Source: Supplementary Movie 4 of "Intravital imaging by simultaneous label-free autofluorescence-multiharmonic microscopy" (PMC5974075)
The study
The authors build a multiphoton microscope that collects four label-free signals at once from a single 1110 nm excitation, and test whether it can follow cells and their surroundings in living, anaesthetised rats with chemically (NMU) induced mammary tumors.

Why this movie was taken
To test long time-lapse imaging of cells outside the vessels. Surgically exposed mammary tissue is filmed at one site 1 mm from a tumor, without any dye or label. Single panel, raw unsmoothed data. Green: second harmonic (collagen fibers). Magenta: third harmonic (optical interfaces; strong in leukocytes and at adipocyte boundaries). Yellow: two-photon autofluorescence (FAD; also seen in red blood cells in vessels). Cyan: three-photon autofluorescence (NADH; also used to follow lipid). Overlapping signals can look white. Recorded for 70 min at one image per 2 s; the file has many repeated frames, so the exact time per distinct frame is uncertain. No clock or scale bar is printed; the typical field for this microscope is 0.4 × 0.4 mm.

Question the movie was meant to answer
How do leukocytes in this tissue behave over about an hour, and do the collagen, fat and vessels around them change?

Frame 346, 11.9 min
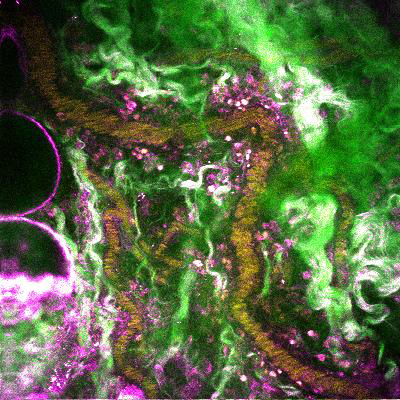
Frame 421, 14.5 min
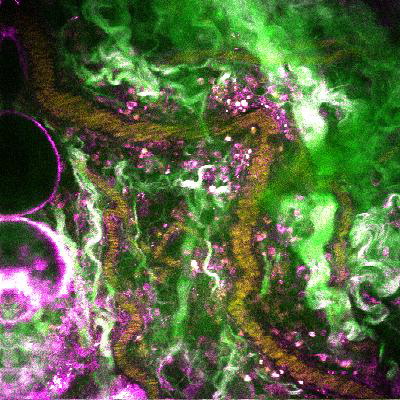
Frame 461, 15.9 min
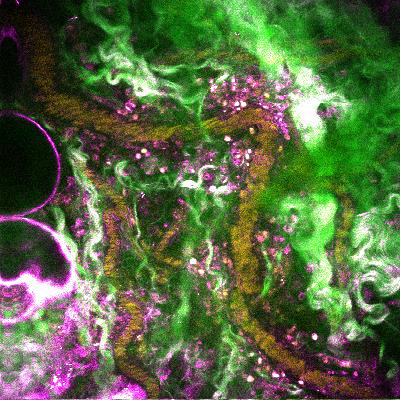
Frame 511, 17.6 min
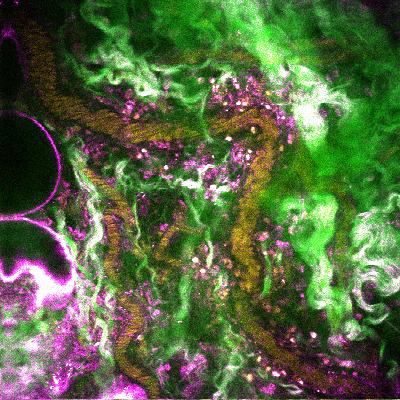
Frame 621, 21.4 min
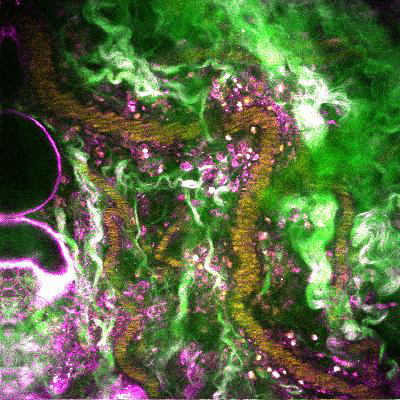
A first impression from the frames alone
One collagen route delivers leukocytes one after another into the same crowd for an hour. The frames show roughly a dozen cells tracked in the notes along the same fibers, in one direction, at about 8-20 µm/min if the field is 0.4 mm. No comparable outward traffic was seen. The fibers keep their course while cells pass, so drift cannot make the tracks. Known: neutrophil swarms elsewhere recruit followers through attractants such as LTB4. Inference: the route may be fiber guidance, a stable gradient, or a track conditioned by earlier cells. The third option is least explored and would predict that followers repeat the leader's small detours.

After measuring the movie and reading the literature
White cells stream into one crowd, repeatedly
In living rat tissue near a tumor, white blood cells keep crossing a small gap into the same crowd for an hour, as the source paper already shows, but their paths cross instead of following one collagen track, and some cells seem to reach the crowd from its other side.

The cause of this traffic cannot be tested here: there is no inhibitor, cell label, second animal or depth stack of this site. What can be tested is the traffic itself and the claim of one collagen route.

The traffic is real and is already the paper's result. Its text describes 14 cells reaching one cluster by 'strikingly similar routes' at different times, and Fig. 4f,j plots them. I recovered 12 of those tracks from Movie 5; all go inward, but the authors chose them. Tracking the unannotated movie independently, I count 11 in and 1 out, 7/1, or 6/0 in the left pocket, depending on threshold; block-shuffled frames leave 1/1 and 1/0. Kymographs show the same streaks, and drift is far too small to make them. A cruder full shuffle still produced a few false crossings. One dim cell seems to cross outward around frames 1105-1141, so 'no outward traffic' is not strictly true.

Fiber guidance is not supported. Cells leave pale collagen and cross a collagen-poor pocket about 20 px wide on intersecting paths. The median angle to local fibers is 41 degrees against 45 by chance, and a straight horizontal line fits the fibers better. Followers do not clearly copy leaders (p=0.15), though 12 tracks could miss a modest effect.

Nor does the crowd appear to have a single entrance. Right of the crowd, tracks run the opposite way, also toward it: 12 in/1 out, 10/2, 11/2, and two such cells are clear by eye. This part is weaker. A second run gave 14/1 but also 8/3, and a tracking-free Fourier measure did not separate this side from a static patch. Below, above and far left, counts are too few or balanced; a region further down-right shows no inward bias. The paper itself traces one cell arriving from below.

I think ordinary swarm recruitment through open spaces is most likely, about 0.7. That the cue is chemical is inference. A review states that neutrophils follow no predetermined paths, take routes of least resistance and are steered by attractants; zebrafish swarms show directional recruitment through LTB4.

Movie 5 is the same recording and Movie 3 shows another site without a swarm in the frames viewed, so repetition is untested. I read the legends of Supplementary Figs. 6 and 7 but did not view the images. What remains beyond the paper is modest: near-chance fiber alignment and a tentative second stream, in one animal and one plane.

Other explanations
1. Fiber contact guidance along one route. FOR: tracks start at the tips of pale collagen; 28% of steps within 22.5 degrees, slightly above 25%. AGAINST: median angle 41 degrees, near chance; SHG-poor pocket; straight path aligns better. About 0.1; thin or out-of-plane fibers are not excluded.
2. Track conditioned by earlier cells. FOR: consecutive paths slightly closer (6.5 vs 7.6 px). AGAINST: permutation p=0.15; entry order inverts at exit. 12 tracks only, so low power; not refuted. About 0.05.
3. Physical gate between collagen rims as the main cause of the shared route. FOR: spread narrows to SD 3.6 px at x=212 (only tracks reaching that far). AGAINST: cannot set direction alone. Probably contributes; about 0.1 as main cause.
4. Sloping-plane or drift artefact. AGAINST: drift <0.1 px/min; cells travel 30-50 px in-plane in 2-5 min. Sloping plane untested, since there is no depth stack. About 0.05.
5. Selection by manual tracing. AGAINST: independent tracking gives the same left-hand bias. It may explain why the paper's Fig. 4f shows only the left route.

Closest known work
Nearest: PMC5974075 (opened), same recording, same one-after-another route, traces and speeds. What is left as new is small: path-to-fiber angle, in/out counts, and a tentative right-hand stream.
PMC9038224 (passages opened): review; neutrophils do not follow predetermined tissue paths, take paths of least resistance and are steered by attractants. Same behavior; general, not this tissue.
PMC7372224 (passages opened): zebrafish swarms, coordinated directional motion to a cluster depending on LTB4 and connexins. Same recruitment pattern; other species and acute wound.
PMC8298094 (abstract opening only): swarm develops around a pioneer neutrophil; concerns the seed, not paths.
PMC12140350 (abstract opening only): pioneer cells need greater deformation at a confining interface; in vitro lead only.

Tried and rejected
First tracker gave 13-16 in/0 out but missed an outward cell seen by eye, so its zero is not trusted. Full frame shuffling gave false crossings of 2/5, 1/2, 2/2; block-shuffled nulls and three thresholds followed. Right-hand counts vary with settings (14/1 and 8/3). Fourier energy did not separate the right side from a static patch. Circle extraction broke some cells into pieces, rejoined by color and position. Red dots on the a check kymograph were plotted 6 px off and not used. A candidate outward event near frame 1800 was not confirmed by eye. The paper's text was fetched in the first batch, before tracking; the independent tracker does not use its traces.

